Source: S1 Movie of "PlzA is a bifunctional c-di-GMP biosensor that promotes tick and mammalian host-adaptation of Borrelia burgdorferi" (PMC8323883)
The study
The authors examine the second messenger c-di-GMP and its binding protein PlzA in the Lyme disease spirochete, in ticks, in mice and in culture. They compare wild-type bacteria with mutants lacking PlzA or Rrp1 (the enzyme that makes c-di-GMP), and with a strain that makes c-di-GMP constitutively.

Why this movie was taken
It is the wild-type reference for comparing swimming behaviour between strains. Live wild-type (strain B31 background; the exact parent isolate is not given in the caption) spirochetes at mid-logarithmic growth are in liquid BSK-II medium. Darkfield microscopy, ×100 objective, total magnification ×1000; there is no stain or fluorescent marker, and the spirochetes appear bright on a dark background. Single panel, one field. The methods state that images were acquired for 10 s per field; the file has 298 frames, so roughly 30 frames per second if it covers that whole period. No clock or scale bar is visible in the frames supplied.

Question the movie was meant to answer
How do individual wild-type spirochetes move and change shape or position over a few seconds in liquid medium?

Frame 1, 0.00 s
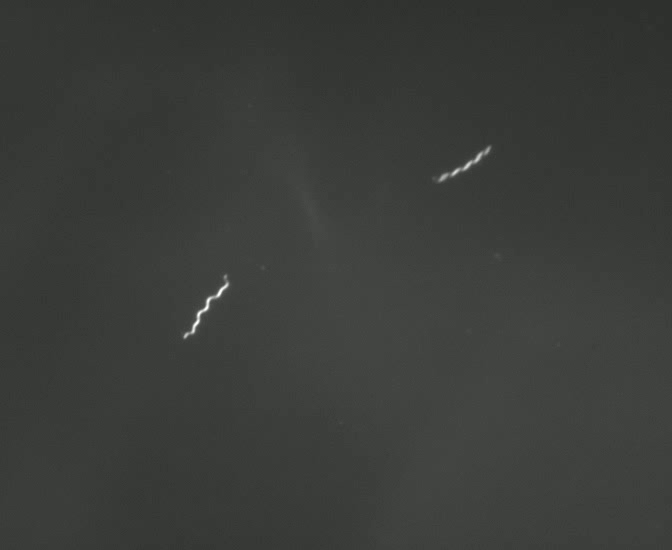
Each *Borrelia burgdorferi* cell is a long, thin swimmer with its motors inside the cell envelope. From other work, bundles of periplasmic flagella are anchored near both poles and wrap around the cell cylinder beneath the outer membrane. Their stiffness bends the flexible body into a wave, and their rotation sends that wave along the cell, pushing against the medium. For a directed run, the motors at the two poles must turn in opposite senses; when both turn in the same sense, the cell flexes without net progress. Rrp1 makes c-di-GMP and PlzA binds it, so this wild-type movie sets the swimming baseline against which the mutants are compared.

Two well-separated spirochetes are in view, both extended and wave-shaped, as expected if their flagella are intact. The sharper one shows several regular bends and a small kink at one pole. The other appears as a row of slanted bright segments, probably because its wave is seen from another angle or passes through the focal plane. A faint streak between them could be an out-of-focus cell, but I can't identify it. A single frame cannot show whether either cell is running, flexing or paused, nor which pole leads.

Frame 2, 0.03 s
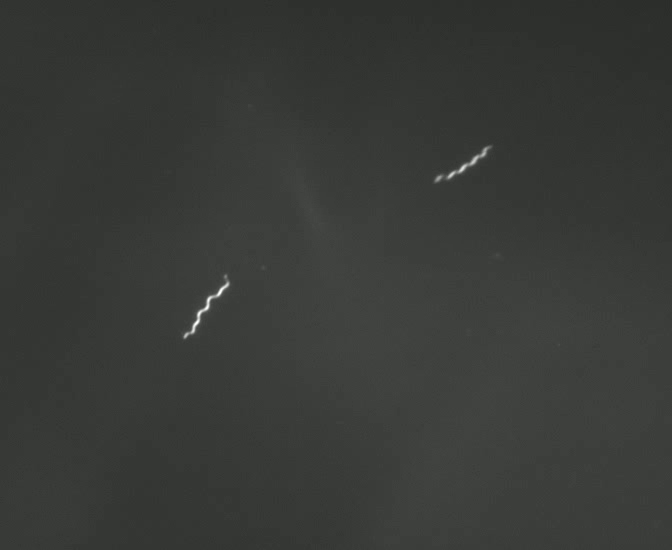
The two spirochetes are in different motor states. In the cell farther from the kinked one, the periplasmic flagella are probably turning: its bright segments have shifted by roughly a third to two-thirds of their spacing, and the faint end has become a distinct segment, while the cell's overall position has hardly changed. A travelling bend, body rolling, or both would produce this as parts of the wave pass in and out of focus. Two frames cannot give the wave's direction, because a short shift one way looks like a longer shift the other. A bending wave need not bring immediate progress, since the body slips through the medium and one frame interval is very short.

The kinked cell keeps the same bends, kink and position, so it is probably paused or held at a surface, though one interval cannot show for how long. The faint streak keeps its place and outline; its slightly softer look comes from file compression, so nothing in it suggests a swimming cell.

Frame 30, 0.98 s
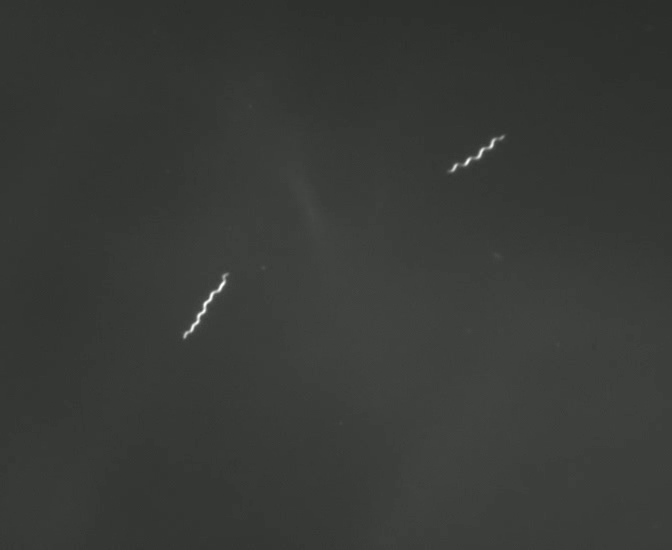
The cell farther from the kinked one makes a directed run and then brakes. Until about 0.6 s its bends travel from the leading pole to the trailing pole at about ten waves per second, while it advances along its own axis, away from the kinked cell, by about a fifth of its body length. The waves run opposite to the advance, as expected if flagellar rotation drives waves that push the medium backward (PMC7225975). Each wave carries the cell only about a sixth of a wavelength, so the body slips a great deal. By about 0.85 s the waves have slowed to one or two per second and the advance has nearly ceased, so its motors have probably slowed; no reversal is apparent.

The other cell stays in place. For about 0.8 s only its kinked end changes, straightening slowly at around 0.3–0.5 s, which could be relaxation. At about 0.84 s its bends begin to shift, first near that pole and then over most of the body, and become shallower and more regular, leaving a small hook. So sudden a start fits motors switching on, probably at that pole first. The opposite pole does not move, so a surface may hold it.

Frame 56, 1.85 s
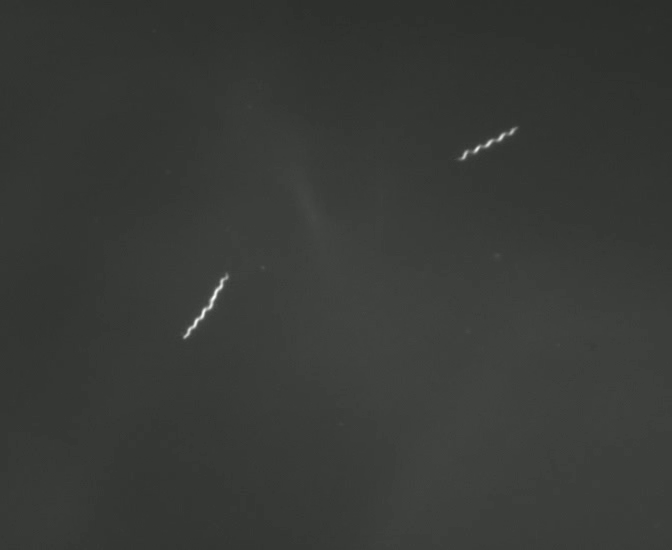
The runner stands still with its motors nearly stopped, then restarts from its leading pole. Until about 1.25 s its bends hardly travel, and they are deeper and more widely spaced than during the run, which fits a motor pause better than two motors turning against each other. At about 1.28 s new, shallower bends appear in the leading half and replace the old ones toward the trailing pole within about a tenth of a second. The trailing half kinks briefly as they pass, and the cell's axis turns about 6°. The cell then advances about a fifth of its body length by 1.85 s in the same general direction. Its waves now pass at roughly 12–15 per second, close to the limit the frame rate can follow, so their direction here is inferred from the slower phases.

The other cell is active but gains no ground. From about 1.15 s, fine waves run from its once-kinked pole to its quiet pole at about ten per second, in the same direction in both halves, while the body bows slightly at mid-length and recovers. Such waves should pull the quiet pole along, yet it stays within about 1% of the body length of its place. That favours this pole being held, perhaps at the glass, over opposed motors.

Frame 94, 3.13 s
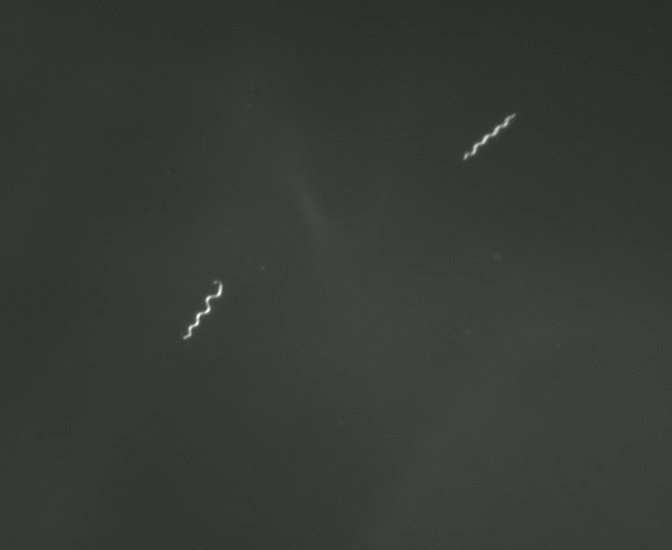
The runner loses its progress although its flagella keep turning. It advances until about 2.0 s, then its trailing pole stays within about 2% of a body length of one spot while its leading pole swings through about 14°, roughly two-thirds of it by 2.3 s. Fast waves, about 12–14 per second, continue along the whole body with no sign that the two halves oppose each other. A stuck trailing pole therefore explains the stall and the pivot better than poorly coordinated motors, although attachment itself is not visible.

The other cell winds down. Its waves slow from about five per second at 2.0 s to one per second by 2.6 s. Between about 2.76 and 2.86 s its bends shift back toward the free pole by nearly half a wavelength; they deepen and spread apart, and that pole curls into a hook, shortening the cell end to end by about 13%. It then almost stops changing. Elastic recoil as the motors stop, or a very short motor reversal, would fit; since the deep shape is nearly still, it is probably a resting shape rather than vigorous flexing. The quiet pole has not moved.

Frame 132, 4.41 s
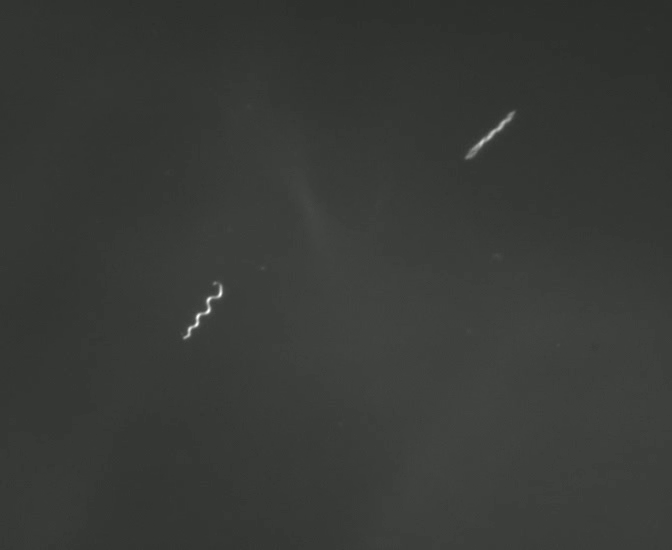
The runner stays stuck while its motors stop and start. Its waves slow to about one per second at 3.4 s, burst briefly at 3.6–3.7 s, then stop: from about 3.77 to 3.95 s every frame shows the same sharp, deep bends, so this is a true pause. At about 4.0 s new motion begins in the leading half while the trailing half still holds its old bends, and one frame later it has spread along the body. The leading pole's motor probably starts first, with the wave then carried backward. From then on, waves pass at about 12–13 per second, fast enough to smear single exposures into a ribbon, as at 4.41 s, while the other cell stays sharp. The poles keep their places and the axis turns only about 3°. Fast waves without progress again favour a held trailing pole.

The other cell is nearly at rest. Its hook opens in a small, sudden step at about 3.3 s, stays open, and closes again between 3.7 and 3.85 s, returning to almost the same shape; after that the cell does not change. The rest of the body barely shifts, so this is a local event at the free pole, perhaps a short motor pulse or a snap between two stable shapes. The opposite pole remains in place.

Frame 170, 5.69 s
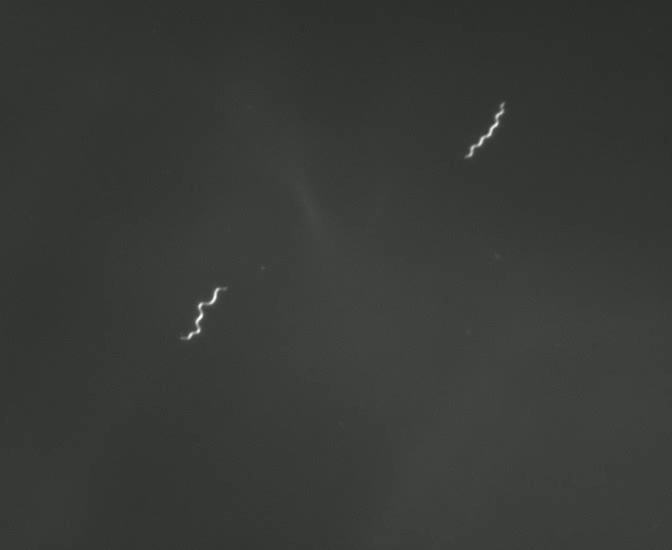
The runner turns while still held at its trailing pole. Its waves continue at about 12–13 per second until about 5.15 s, then weaken to about five per second with a brief near-pause; smeared exposures come and go during the fast phase, so the ribbon shape marks speed and not a lasting change. During the fast phase the leading pole swings steadily through about 11°, mostly between 4.5 and 5.1 s, while the trailing pole keeps its place within a few percent of the body length. The leading half finishes visibly curved. This second pivot about the same pole, under strong waves, strengthens the case for attachment there.

The other cell becomes active from its quiet end. At about 4.44 s bends near the quiet pole begin to shift while the hooked half stays still. In steps over the next half-second the change works along the body; the quiet end turns sideways at about 5.1 s, and the hook opens by about 5.5 s. The bends move slowly toward the hooked pole, opposite to the waves seen before 2.7 s, so a motor at the quiet pole is probably turning weakly and in fits. That pole itself shifts only slightly, so any tether there is probably flexible.

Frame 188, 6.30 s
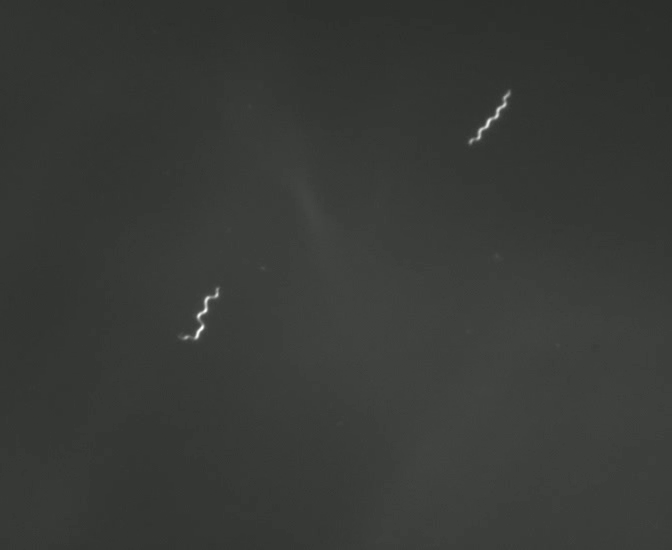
The runner breaks free and runs again. Its waves pass from leading to trailing pole at about eight per second from 5.8 s; the trailing pole begins to shift by about 5.9 s, and the cell advances about a fifth of its body length by 6.30 s, with the same pole leading. These waves are slower than those it made while stuck, so release of the trailing pole, more than stronger motor drive, probably restored progress. Any attachment must have been reversible. The curved leading half straightens and the heading changes little. No reversal is evident.

The other spirochete still makes little net progress, but its bends now march along the body. They move from the quiet pole toward the pole nearer the runner, quickening from under one to about two per second. The end nearer the runner turns back from its sideways pose by about 6.0 s, and the end away from the runner lengthens into a sideways limb with a sharp kink by 6.20 s. A shared direction of bend travel favours one slow wave, driven from the quiet pole, over separate flexing at each pole.

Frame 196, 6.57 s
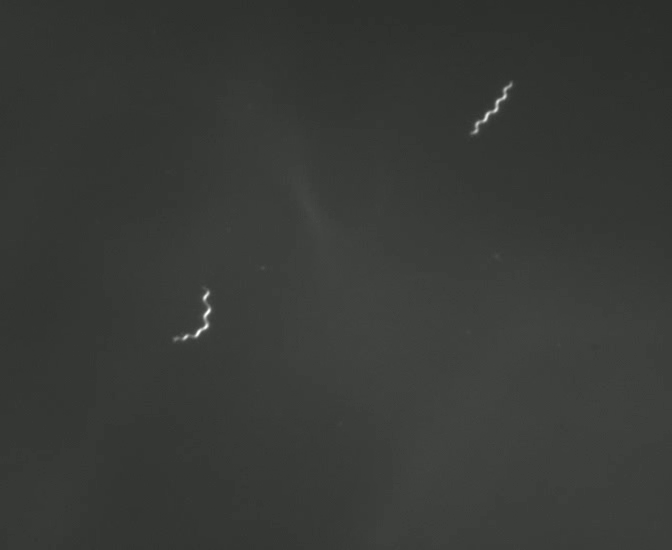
The runner adds about 13% of its body length and then brakes. Until about 6.5 s its waves keep running backward at roughly 8–12 per second and both poles advance together with the axis almost unchanged. Over the last few frames the waves collapse to almost nothing, the trailing end quieting last, so its motors have probably just been switched off or slowed sharply.

The other spirochete's slow wave becomes fast. Its bends now travel at about four to nine per second from the quiet pole toward the pole nearer the runner, the reverse of the direction it showed in the first 2.5 s. The sharp kink opens by about 6.40 s and a broader elbow forms nearer mid-body. The pole nearer the runner swings sideways by about a sixth of the end-to-end length between 6.40 and 6.46 s, while the quiet pole begins to slide outward, by about a tenth of that length. With waves running this way the quiet pole should lead, so its movement suggests that whatever held it is giving way.

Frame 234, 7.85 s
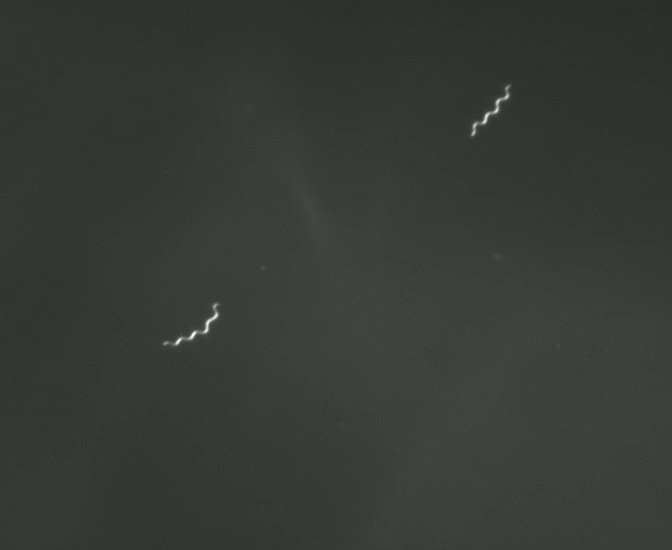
The runner's motors come to a full stop. From about 6.65 s its bends stay sharp and nearly identical from frame to frame, so hidden whole wave cycles can be excluded. The bends only creep slowly, becoming deeper and more widely spaced, and the cell shortens end to end by about 5%. This slow drift looks like elastic settling of an undriven body rather than motor activity. The cell does not reverse.

The other spirochete swims along its own curved body with the pole away from the runner leading. Its bends travel the opposite way, toward the pole nearer the runner, at about four to five per second until about 7.5 s, as backward waves should when the far pole leads. That pole moves outward by about a seventh of the body length, and the opposite pole follows toward the elbow, which opens into a shallower arc with a small hook at the trailing end. The waves stop by about 7.65 s and the cell is then still. Because both poles move, the earlier hold at the far pole has been released.

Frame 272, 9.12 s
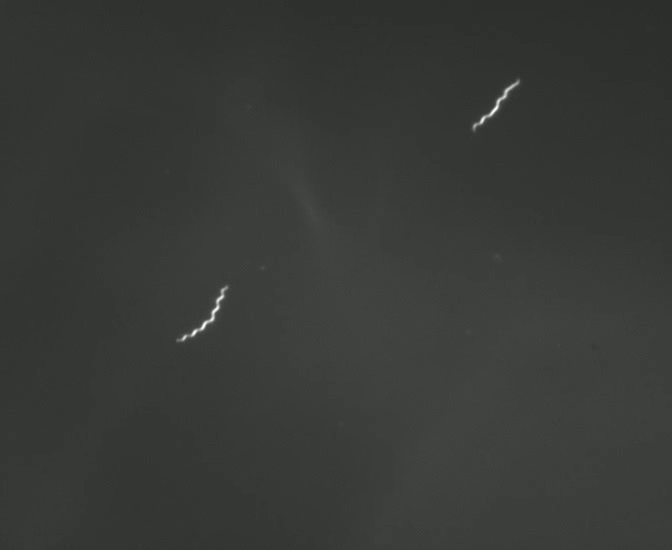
The other spirochete reverses after a true pause. Its bends and both poles stay still until about 8.48 s. Fine new bends then appear at the pole nearer the runner and spread along the body, while the far end keeps its old deep bends until about 8.8 s. Waves now travel toward the far pole at about six to seven per second, and the cell slides back along its own curve with the pole nearer the runner leading; that pole advances about a quarter of the body length by 9.12 s as the arc opens. Wave direction and swimming direction have both switched, so rotation at both poles has probably switched too. This matches the run–flex/pause–reverse pattern described for wild-type cells (PMC4013479).

The runner also stays still, until about 8.73 s. It too restarts at its leading pole: new bends replace the old ones toward the trailing pole over about 0.3 s, at only a few waves per second. It advances about a tenth of its body length in its old direction by 9.06 s; its ends uncoil, but its body axis turns only about a degree. The two cells restart about a quarter of a second apart, so each probably controls its motors independently.

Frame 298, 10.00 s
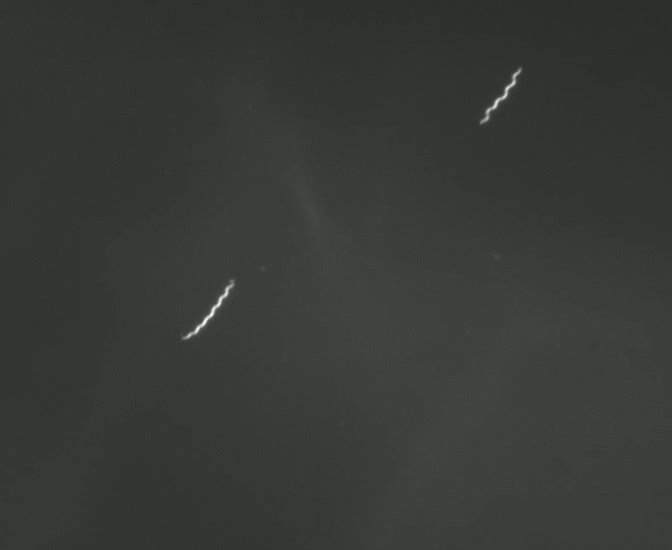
The runner re-aims, runs briefly and brakes again. By about 9.2 s its axis has turned roughly 5°. Its flagella keep turning, with waves at about nine per second, yet until about 9.6 s it gains almost no ground, so it is again held or producing little net thrust rather than waiting. It then advances about a tenth of its body length by 9.85 s with the same pole leading. By about 9.93 s the waves have nearly stopped and the bends are deeper and more regular, as in its earlier pauses.

The other spirochete continues its reversed run, but more slowly. Waves still travel toward the far pole at about six per second, the arc opens, and the leading pole shifts about a tenth of the body length toward the runner by 10.00 s; elastic straightening probably contributes early. A nearby speck stays put, which argues against flow carrying the cells.

Over ten seconds, these two wild-type cells ran, paused, flexed and re-aimed, and one reversed. Two cells cannot establish how often each occurs.

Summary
A *Borrelia burgdorferi* cell swims by rotating periplasmic flagella anchored near both poles, bending its flexible body into waves. From other work, opposite rotation at the two poles gives runs, and same-sense rotation gives flexing (PMC7225975). The motors themselves are not visible here, so motor states are inferred from the waves.

One cell alternated runs, stalls and full stops. It ran at about a third of a body length per second, with bends travelling from leading to trailing pole, until about 0.6 s and again from 1.3 to 2.0 s. It then stuck at its trailing pole until about 5.8 s, pivoting, although fast waves continued for most of that time. It ran from about 5.8 to 6.55 s, stood completely still until 8.7 s, and resumed in short advances until 9.85 s. Overall it moved roughly 1.1 body lengths and turned about 23°, always with the same pole leading.

The other cell was nearly still until 0.84 s. It then carried fine waves toward one pole without moving, probably because that pole was held, and wound down into a deep-bent, almost still shape by 2.9 s. Bends crept the opposite way from 4.4 s and sped up after 6.3 s; the held pole then moved off and led until about 7.5 s. The cell stopped at 7.65 s, and after 8.5 s both its waves and its movement reversed. It ended close to its starting place.

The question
Largely yes, for these two cells. Individual wild-type spirochetes can run, stop, stall with flagella turning, re-aim and reverse within seconds. The runner's advance is clear between 0.00 and 1.85 s and again between 5.69 and 6.57 s; its changed heading shows by 5.69 s. The other cell's reversal shows in the frames from 7.41 to 9.12 s, where wave direction and travel switch together. Wave direction is readable up to about ten waves per second; faster waves approach the frame-rate limit and their direction is inferred. Two cells cannot give typical frequencies, no scale bar gives absolute speed, and no mutant is shown for comparison.

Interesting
1. Restarts began at the pole from which the waves then travelled. In the runner this was the leading pole (1.28, 4.0 and 8.75 s); in the other cell it was one pole at 0.84 and 8.5 s and the other at 4.44 s. The motor at that pole may start first, or both may start with the wave visible there first. The order is clear, its cause uncertain. High-speed imaging with labelled flagella would test it.

2. Bends were fine and shallow while waves ran, but deeper and about 20–45% more widely spaced when they stopped. Motor torque may reset the balance between flagellar and body stiffness. Exposure blur can flatten fast bends but should not change their spacing; rolling could alter the projection. Three-dimensional tracking at different viscosities would help.

3. Waves often ran without travel: the runner gained only about 6% of its length between 2.0 and 5.75 s, pivoting about its trailing pole, though its waves were faster than in its runs. Brief, reversible adhesion at a pole would explain this and the re-aiming. Confidence is moderate for a held pole and low for what holds it. Passivated glass, deeper chambers or adhesin mutants would separate adhesion from unbalanced motors.

